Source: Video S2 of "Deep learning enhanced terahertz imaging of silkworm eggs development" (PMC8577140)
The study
The authors image single silkworm eggs (Bombyx mori, purchased in diapause, resuming development at about 20-22 °C) in transmission with a 4.3 THz quantum cascade laser and a THz camera. They train a neural network (YOLO v4) to recognise the development stage. Day 1 means 8 days before hatching; Day 8 means less than 24 h before hatching.

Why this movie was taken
It shows the trained network running on THz images. There is no stain or fluorescent marker: pseudocolours code the THz intensity received by the camera. The large patterned oval is the THz light spot; the egg is the small red spot near its centre, as it absorbs THz waves. The box and its label are the network's output: egg position, predicted day and confidence. The label is not a clock. Images were acquired at 9 frames per second, on different days; playback time is not real developmental time. Spatial resolution is about 300 µm and the effective imaging area about 10 mm across; no scale bar. Whether one egg is shown throughout is not stated for the video.

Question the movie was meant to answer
Can the network find the egg in THz images and assign it a development day, and with what confidence?

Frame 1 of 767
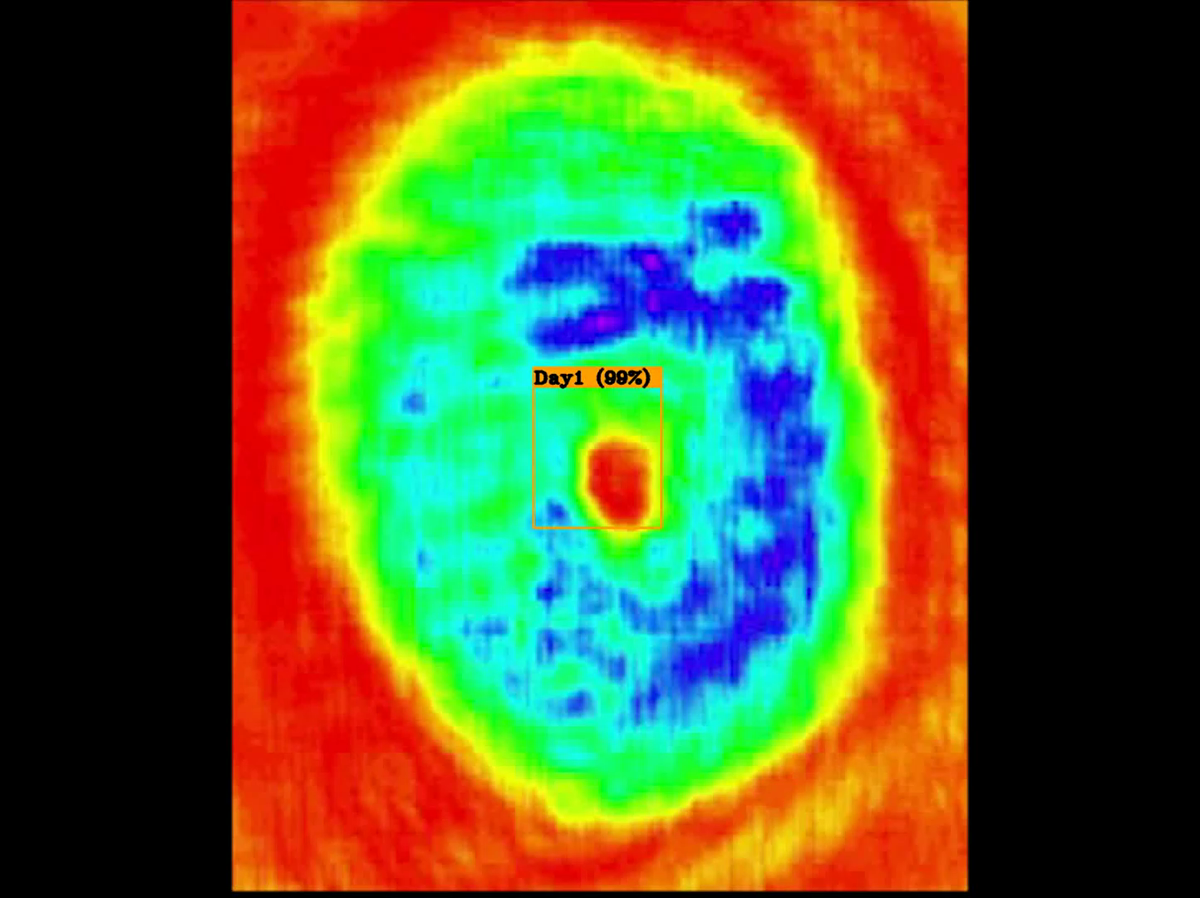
A silkworm egg is a nearly closed chamber: a tough chorion, pierced by fine air channels, encloses a watery, yolk-rich interior, and within it a serosal membrane surrounds yolk and embryo. In *Bombyx* generally, diapause halts the embryo as a young germ band. Once released, it resumes cell division, segments, grows appendages, turns over within the egg (blastokinesis) and consumes the yolk, becoming a larva that chews its way out. Oxygen enters through the shell while carbon dioxide and some water vapour leave.

Liquid water absorbs terahertz radiation strongly, so the unstained egg supplies its own contrast. The experiment asks whether development changes this absorption pattern enough for a network to read the egg's stage.

Here the egg is a hydrated, strongly absorbing body: its compact core transmits so little that it matches the unlit area outside the beam. Its graded rim probably combines a shorter path through the curved edge with blur, since 300 µm is a sizeable fraction of an egg roughly a millimetre long. No embryo, yolk or membrane can be resolved. The network assigns Day 1 at 99%, eight days before hatching, when the embryo is probably still building its body plan amid abundant yolk; that stage is inferred, not seen.

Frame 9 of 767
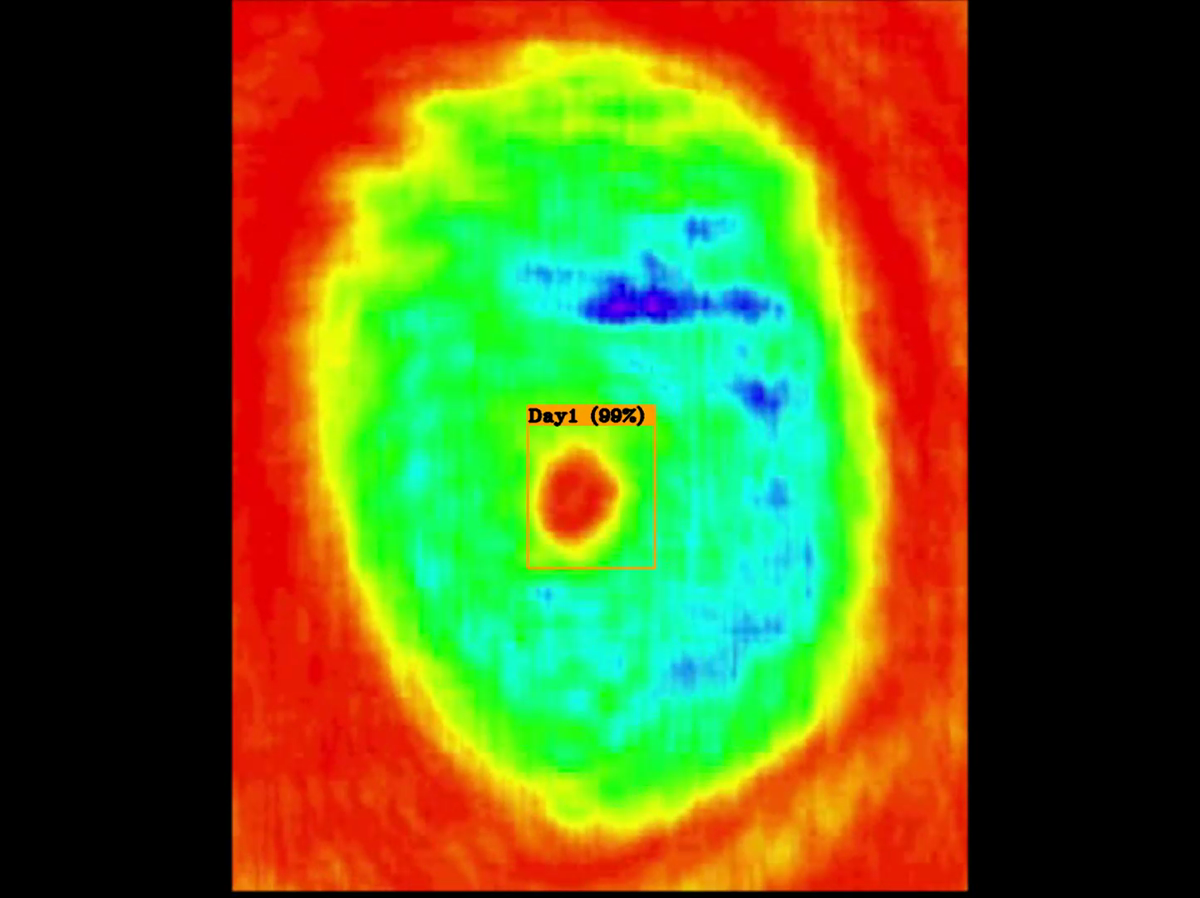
The egg shows no developmental step here: it still absorbs strongly as a whole and is called Day 1 throughout, at 99% at the end after a brief dip to 88%. Its dark core shifts sideways and changes from a tapered shape, through an irregular one, to a rounded one within about eight frames. A living egg could not do this, because the embryo is sealed inside a stiff chorion and cannot move or reshape the shell. Repositioning, another orientation or another egg is more likely. The beam is also dimmest in the last view, so outline and rim partly reflect illumination.

What persists is the water-rich content. In an early embryo, cells probably grow by drawing on the yolk, which moves material within the shell while most of the water stays inside. Such redistribution could leave the overall shadow almost unchanged. The call stays at Day 1 across these few views, but that is too little to show that the classifier tolerates varied views, or which feature it uses.

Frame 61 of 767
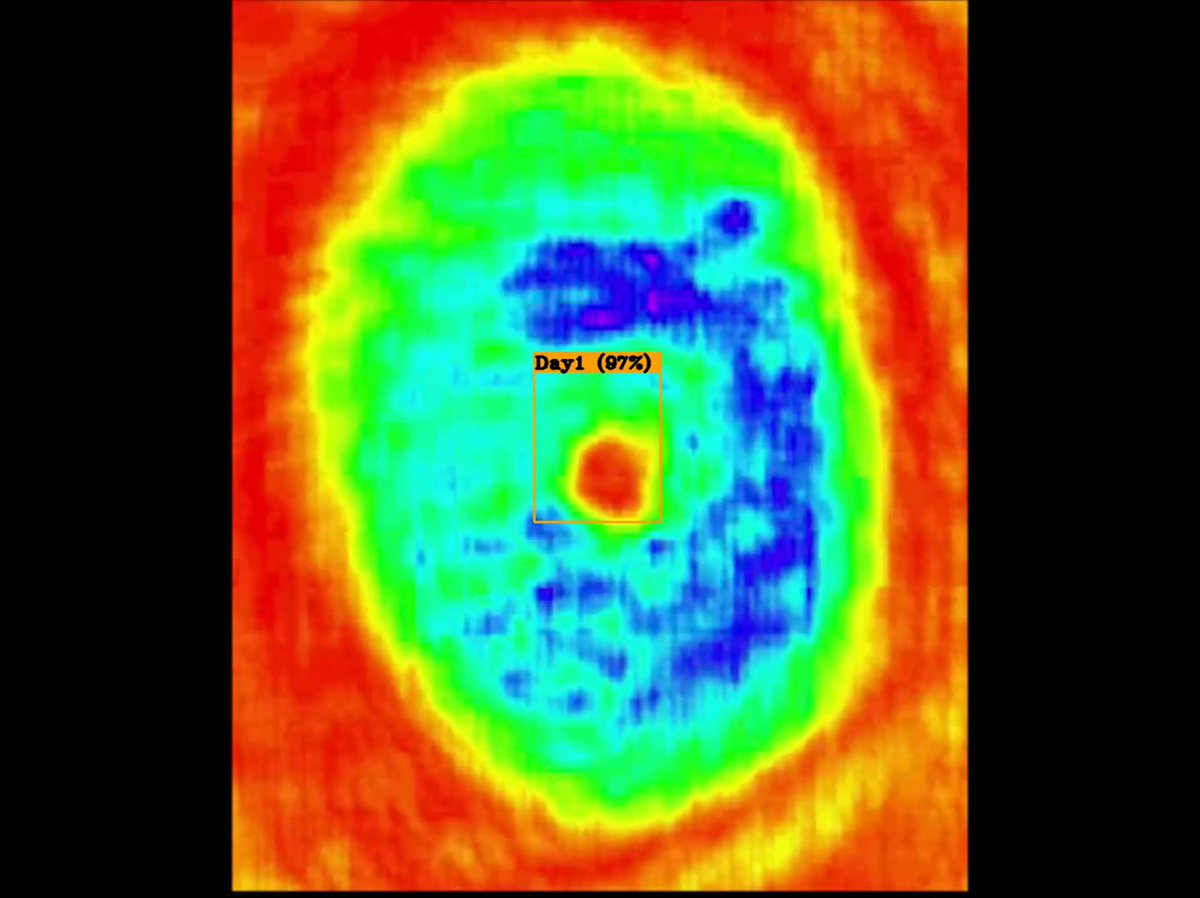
The egg stays a strongly absorbing, water-rich body, but its core is often uneven: in about two thirds of the views the centre transmits slightly more than the ring around it, and this patch comes and goes from one view to the next. Silkworm eggs are flattened and often have a shallow central dimple as they lose a little water through the shell, so the terahertz path there is probably shorter; diffraction around so small an object could give the same patch. An embryo could not make and erase it repeatedly within a few frames, so the views are probably separate pictures rather than one continuous recording.

Almost every view is still called Day 1, though with confidence anywhere from 58% to 99%. Three break the run: Day 4 at 58%, in a box that also carries a Day 1 outline as if two ages were proposed for one egg, then Day 2 at 96% and at 41%. Embryos do not develop backwards, and a jump of three days and back cannot be growth. These are misreadings, or eggs of other ages mixed in; a day of tissue growth probably redistributes yolk and water too subtly to resolve here.

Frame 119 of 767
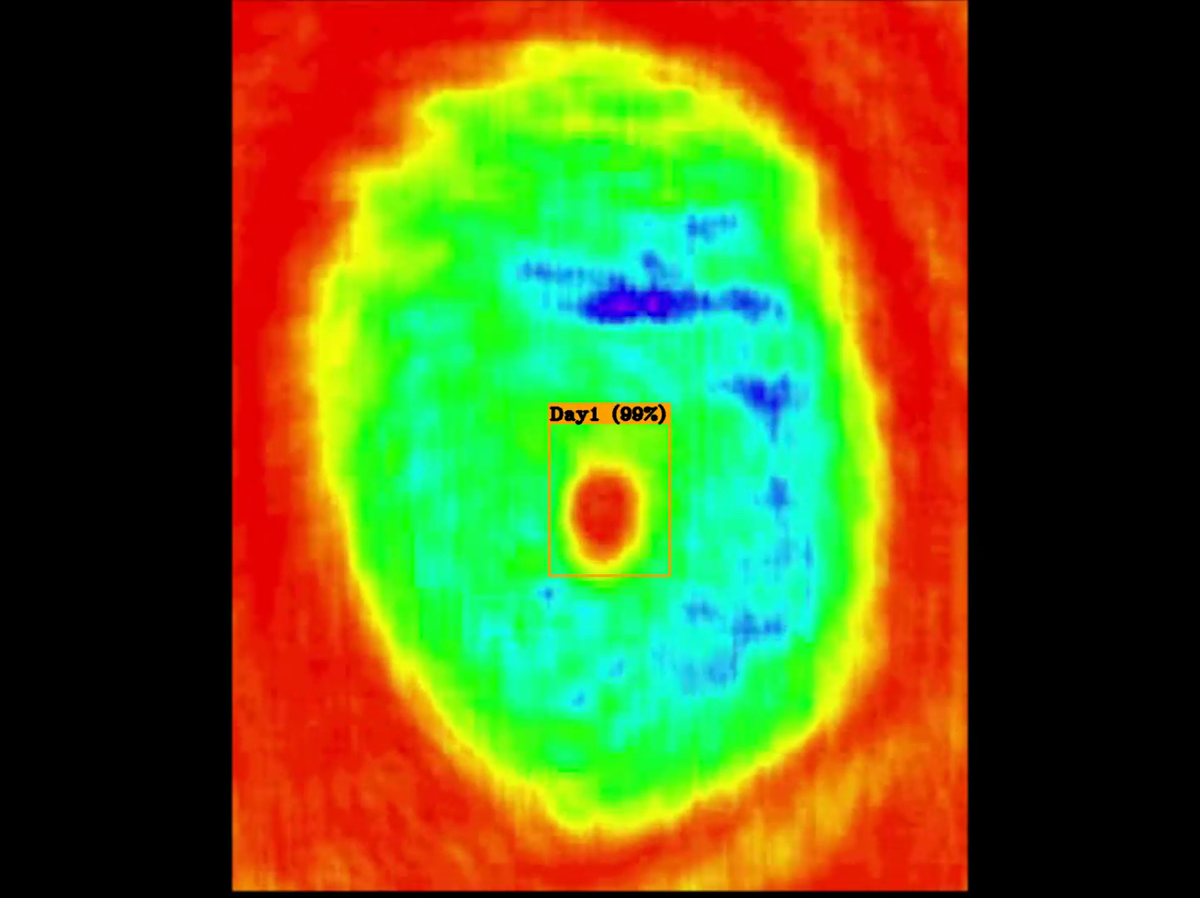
The egg remains a compact, water-rich absorber, and nothing here can be followed as continuous development. Its core alternates between squarish, tapered and oval forms that a stiff chorion would not let a living egg adopt, so separate views or separate eggs remain likely.

The calls are less settled than before. About two thirds of the views are Day 1, mostly at 93-99% but down to 50%; the others are Day 2, up to 97%, or Day 3, up to 98%, and one view carries Day 2 and Day 1 together at only 32%. If the paler centre is the dimple, gradual water loss would thin the path there and might give a cue to age. These views do not support that: the centre is paler in about half of all of them, and in only two of the four called Day 3. An embryo two days further on would probably have more advanced segments and limbs, but none can be resolved.

The final smooth, oval egg is again Day 1 at 99%. The reversals could come from interleaved recordings or from errors between neighbouring ages, since the true ages are not shown.

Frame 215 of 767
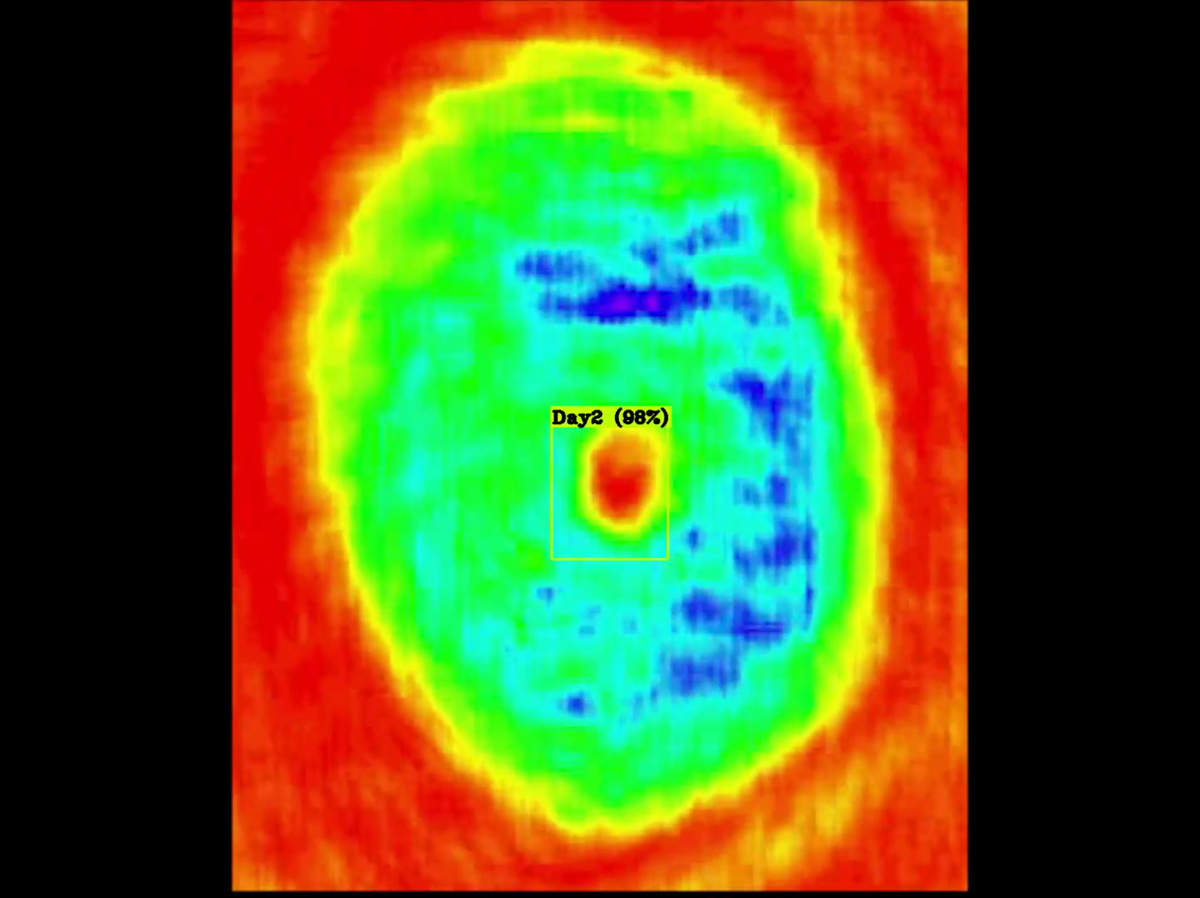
The egg is still a strongly water-absorbing body, but its contents do not look uniform: the last view transmits more toward one end while the rest stays opaque. Lipid absorbs terahertz far less than water, so a yolk-rich region beside wetter tissue could produce this. However, nearly every view in this stretch is paler toward that same end, whatever day is called, and embryos would hardly all lie the same way. A fixed beam gradient or a constant placement of the egg is likelier. The embryo itself remains unresolved.

Partway through, the dominant call switches cleanly from Day 1 to Day 2, which then holds in most views at 80-99%, with a low of 36%. Scattered among them are Day 4 calls, from 27% to 99%, a Day 3 at 46% paired with Day 2, and a Day 5 at 98% whose label and box lie across the egg. By Day 5, four days before hatching, a silkworm embryo would probably be near or past blastokinesis, which no embryo could reach and reverse here. Misclassification or mixed recordings are likelier.

Some Day 2 views have a small transmitting centre and others are solid, so a paler centre does not cue age; beam pattern, which also changes between views, may contribute.

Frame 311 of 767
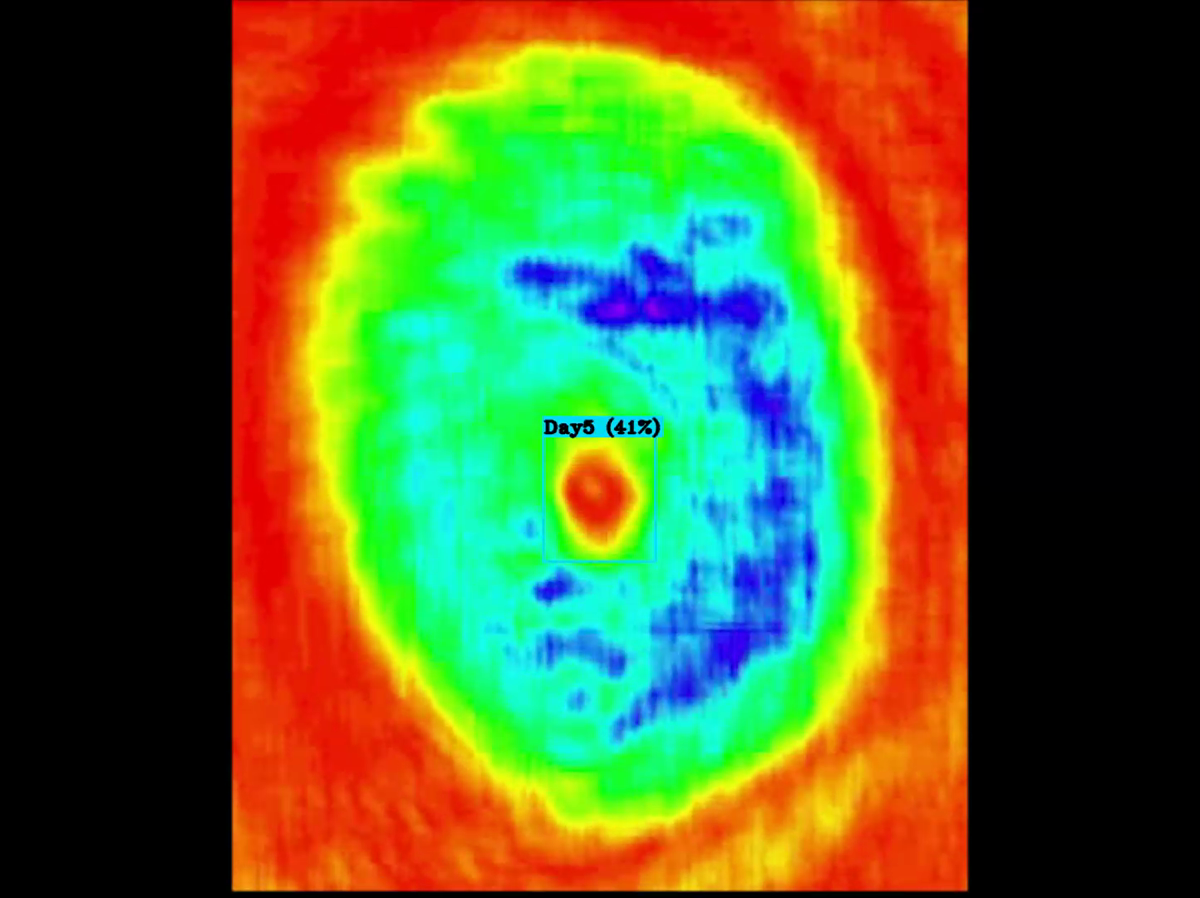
The egg keeps enough water to absorb strongly in every view, even as the dominant call passes from Day 2 to Day 3 about three quarters of the way through. Its outline changes from oval to squarish, elongated and diamond-like from one view to the next, which again fits separate views or eggs rather than a developing embryo.

Persistent absorption is plausible across these ages: insect embryos generally burn yolk fat, and that oxidation makes water, partly offsetting what escapes through the shell. The silkworm embryo could therefore be reorganised extensively while the egg's total water, which dominates this signal, changes little.

A single call is a poor guide. Day 5 appears at 97% among Day 2 views and again at 97% among Day 3 views, Day 6 at 91% and Day 1 at 86%, each for one view before the call reverts, and the last view is Day 5 at only 41%. A living embryo cannot leap three days and return, so these are probably confident errors. A more transmitting centre occurs in about a third of the views, under different calls. One 98% Day 2 box even cuts off part of the egg: high confidence guarantees neither accurate location nor accurate age.

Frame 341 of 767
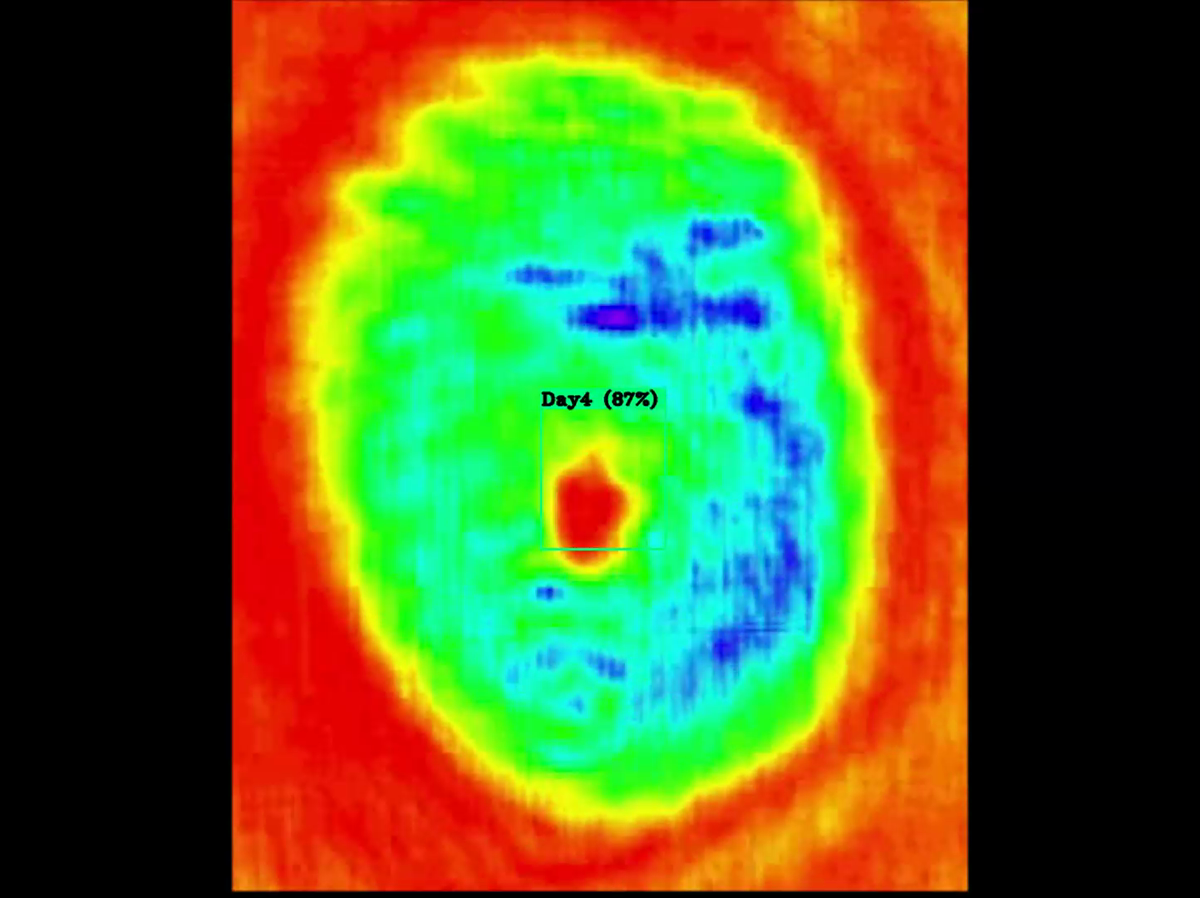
The egg stays a water-rich absorber, and its darkest core at the end is unlikely to mean that it gained water. In insect eggs generally, a lipid layer inside the chorion is the waterproofing (PMC10215591) while air channels admit oxygen, so an egg in air has little means of rapidly becoming wetter. The beam is dimmest in this last view and must darken the core somewhat, but the core is darker than in nearly all views under comparably dim light, so a different view, a longer path through the egg or another egg probably adds to it.

Day 3 is the call in two thirds of the views, from 66% to 99%. The exceptions each last one view: Day 6 at 92%, Day 7 at 37% with its box covering only the upper part of the egg, Day 5 at 39%, and Day 4 at 80% and finally 87%. At Days 3-4, a silkworm embryo is probably lengthening its limbs and forming organs before its turn, but none of that is resolved. Day 3 spans rounded, squarish and elongated cores, with and without a faint transmitting centre, so neither outline nor centre alone sets the call. The final pointed core, cut by its box, is not evidence of growth: the stiff shell should not reshape this way.

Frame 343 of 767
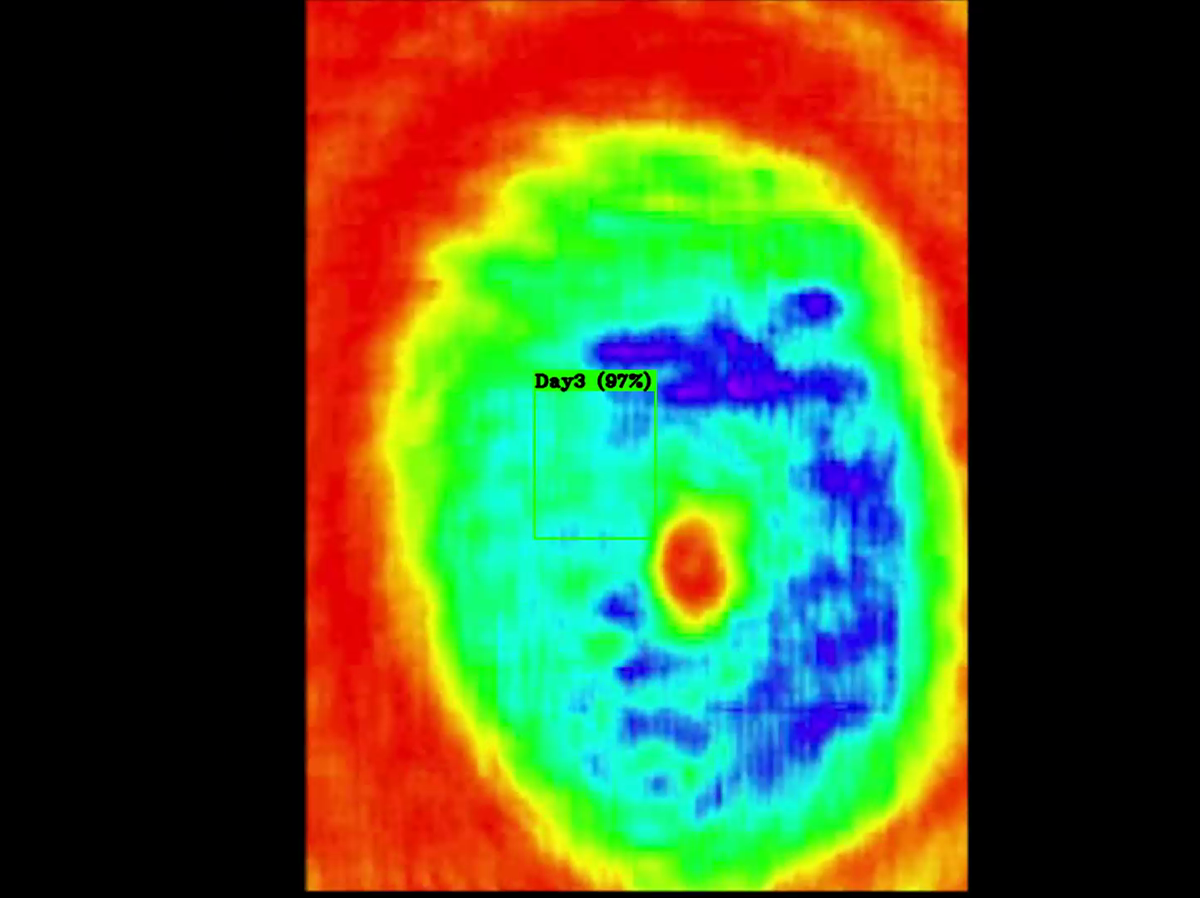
The egg has not dried out or moved by itself: it is still a compact, water-rich absorber, although its core is now about a quarter smaller, evenly oval and slightly more transmitting at the centre. Losing that much water within two frames is implausible, because a silkworm egg loses water slowly across its waterproofed shell, over days. The surroundings transmit only slightly more than before, so brighter light explains little of the paling, and a different view or egg is likelier. Egg and beam are displaced together, so the whole image has been shifted.

The call returns from Day 4 to Day 3 at 97%, yet its box misses the egg entirely. The box would enclose the egg if the image shift were undone, so it was probably drawn in coordinates from before the shift; otherwise, the network located the egg wrongly. Either way, this box ties the stage to no visible egg feature, and the embryo's true age remains unknown.

